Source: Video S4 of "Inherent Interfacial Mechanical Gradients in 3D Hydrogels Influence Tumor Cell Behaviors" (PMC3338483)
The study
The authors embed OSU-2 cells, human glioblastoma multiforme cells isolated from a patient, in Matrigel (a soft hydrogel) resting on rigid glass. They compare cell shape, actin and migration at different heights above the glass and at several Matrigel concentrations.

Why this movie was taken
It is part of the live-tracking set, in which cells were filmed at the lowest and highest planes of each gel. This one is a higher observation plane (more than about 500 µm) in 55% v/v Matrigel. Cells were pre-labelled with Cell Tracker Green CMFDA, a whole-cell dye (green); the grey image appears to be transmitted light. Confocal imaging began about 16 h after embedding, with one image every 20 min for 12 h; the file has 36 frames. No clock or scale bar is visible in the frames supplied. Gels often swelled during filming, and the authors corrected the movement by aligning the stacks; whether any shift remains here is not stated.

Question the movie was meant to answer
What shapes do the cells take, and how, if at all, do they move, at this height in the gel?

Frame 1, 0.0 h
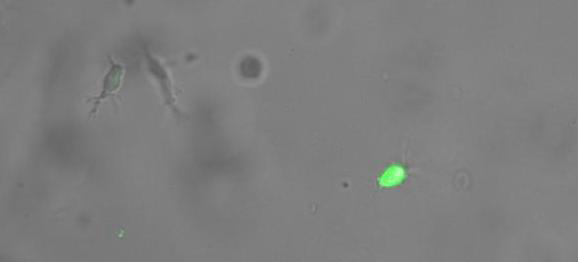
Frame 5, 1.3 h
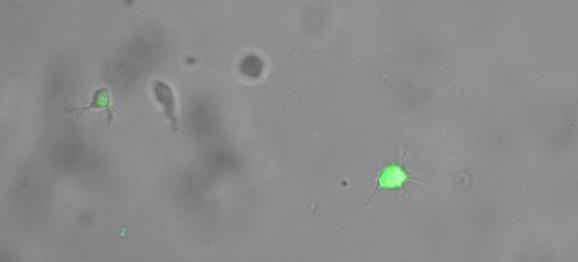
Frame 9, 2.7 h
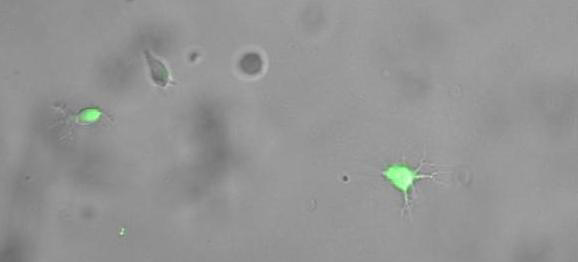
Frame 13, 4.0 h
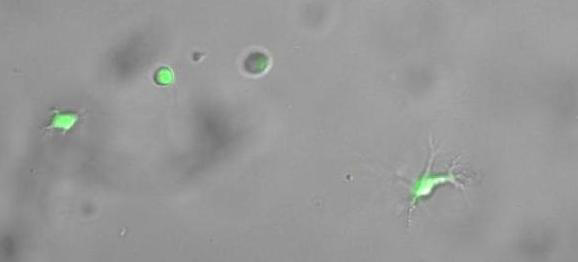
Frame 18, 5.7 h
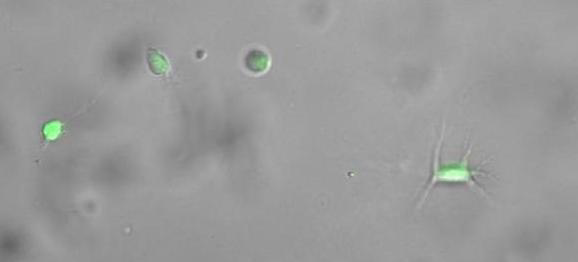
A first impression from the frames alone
The spindle keeps its axis through complete rounding, as if the gel or cortex remembers it. The spindle loses its processes at 1.7-2.0 h and is a smooth sphere at 4.0 h, yet processes return close to the original line at 2.3, 4.3, 7.3 and 10.3 h. Its lower end is forked or tipped with a small stub near the same place at 1.3, 3.0-3.3 and 4.3-4.7 h. Only around 6.0-6.3 h does the body turn clearly off this axis, while a thin thread still points the old way. Rounding should erase much of the cell's own polarity, so the memory may sit outside it, as a loosened channel or aligned matrix, or in residual fibres too thin to see. This is more specific than 'the cell reverses': the direction flips but the line stays.

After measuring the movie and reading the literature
Tumor cell shuttles along one line between roundings
One brain-tumor cell in soft gel shuttled back and forth along nearly one line for 12 hours, but after truly rounding it stretched out along its starting line in only two of three cases, and the other cells measured did not do so.

The counts first. By a strict rule set after the fact, this glioblastoma cell truly rounds and then extends three times. It comes back within 15 degrees of its starting axis in 2 of 3 cases, and of the axis just before rounding in 1 of 3. Three other cells, in this movie and Video S6, give 0 of 5 (tables). The difference is not significant, so axis memory is not established.

What is seen? At the start the cell points at 64-70 degrees. At 1.7-2.0 h its processes go, but the body stays oval (aspect ratio 1.39-1.47) at 50-58 degrees, so axis is never lost. It extends again at 61-70. A process then swings to about 20 degrees, the cell is round in projection at 4.0 h, and 20 min later it is bipolar at 63 degrees. This is the one striking event. Later values wander: 82-86 degrees at 6.0-6.3 h, about 50 at 7.3-8.0 h, 26 then 16 at 10.3-10.7 h, which contradicts the reader's last example. Lower tips do not return to one place.

The firmest result is movement. Corrected with three landmarks, the body shuttles on a short line, SD 10-11 pixels along and 2.4-3.8 across, path about 180 pixels, net near 10. Hand-placed centres agree, but the line turns from 70 to 42 degrees. A bipolar cell moving along its own axis would draw the same track, so this is no proof of a channel.

The cause is untested. Thin threads stay at the lower right at 5.3-6.7 h while the body points elsewhere, and an average of 3.7 and 4.0 h shows a faint thread where the next process appears, near compression noise. I favour residual fibres or adhesions, with chance next. One plane, 20-min sampling and no matrix image leave a channel or tilting open.

Other cells are mixed rather than cleanly opposite. The left cell here changes by only 21-26 degrees over two roundings, and both S6 cells later come back near an earlier axis, one beside a tail it had left. Cells in S2 and S8 mostly stay round.

The source paper mentions only extension and retraction of short processes and plots speeds. The nearest opened paper, PMC8257581, has cells shuttling on their own footprints; PMC9395190 has back-and-forth motion in 3D; PMC7614879 has shape memory by retraction fibres. What is left as new is one event in one cell.

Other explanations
1. Chance or ordinary short-term axis persistence in one selected cell (about 30%). For: 2 of 3 versus 0 of 5 is not significant; only 1 of 3 keeps the axis just before rounding; the S4 left cell also changes by only 21-26 deg across two roundings, showing moderate persistence without any special memory; events chosen post hoc. Against: close match at frame 14 and narrow shuttling over 12 h. 
2. Channel or remodelled matrix left along the path (about 12%). For: narrow line in the gel frame (2.4-3.8 px across); return at frame 14 to the older rather than latest axis. Against: no wall or matrix signal; tips scatter; line rotates 70 to 42 deg; a bipolar cell moving along its own axis gives the same track. Matrix imaging not available. 
3. Tilting or focus change seen as rounding (about 10%). For: single plane, cell moving through focus. Against: the outline in frame 13 is sharp, and out-of-focus processes stay visible as blur in frame 1. No z-stack to test it. 
4. Out-of-focus neighbours straining the gel along that line (about 3%). For: dark blurs lie up-left and down-right. Against: they shift; no strain was measured.

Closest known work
NEAREST OPENED: PMC8257581 (passages): MDCK cells on 1D and 2D micropatterns oscillate because they leave long-lived footprints and turn back at the edge of the visited area. Same: shuttling and external memory. Differs: patterned 2D, no rounding. 
PMC9395190 (passages): in 3D cell-derived matrix some cells move back and forth about a constant central position. Same: 3D shuttling. Differs: fibrous matrix, no rounding or axis recovery. 
PMC7614879 (passages): retraction fibres and adhesions keep a memory of interphase shape through mitotic rounding and guide respreading. Same: shape memory through rounding. Differs: mitotic, 2D. 
PMC6176826 (search abstract only; full text not available): matrix plasticity and migration in nanoporous gels. PMC10165398 and PMC4872764 (search abstracts only): interphase rounding with retraction fibres; elongated mitosis in 3D collagen. 
LEFT AS NEW: at most one interphase cell in soft Matrigel returning once, at frame 14, to an older axis after rounding in projection.

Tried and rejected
Gradient-based segmentation merged the cell with a neighbour's blur and was replaced. Gel drift as the cause of shuttling: rejected by three separate landmarks. Frame 8 mask leak as the cause: rejected. Lower tip returning to one fixed place: rejected. Axis kept through every complete rounding: rejected, 2 of 3 by the starting axis and 1 of 3 by the axis just before. General behaviour in soft gel: not supported, 0 of 5 events in three other cells. Mitosis: no division seen and re-extension takes 20 min.

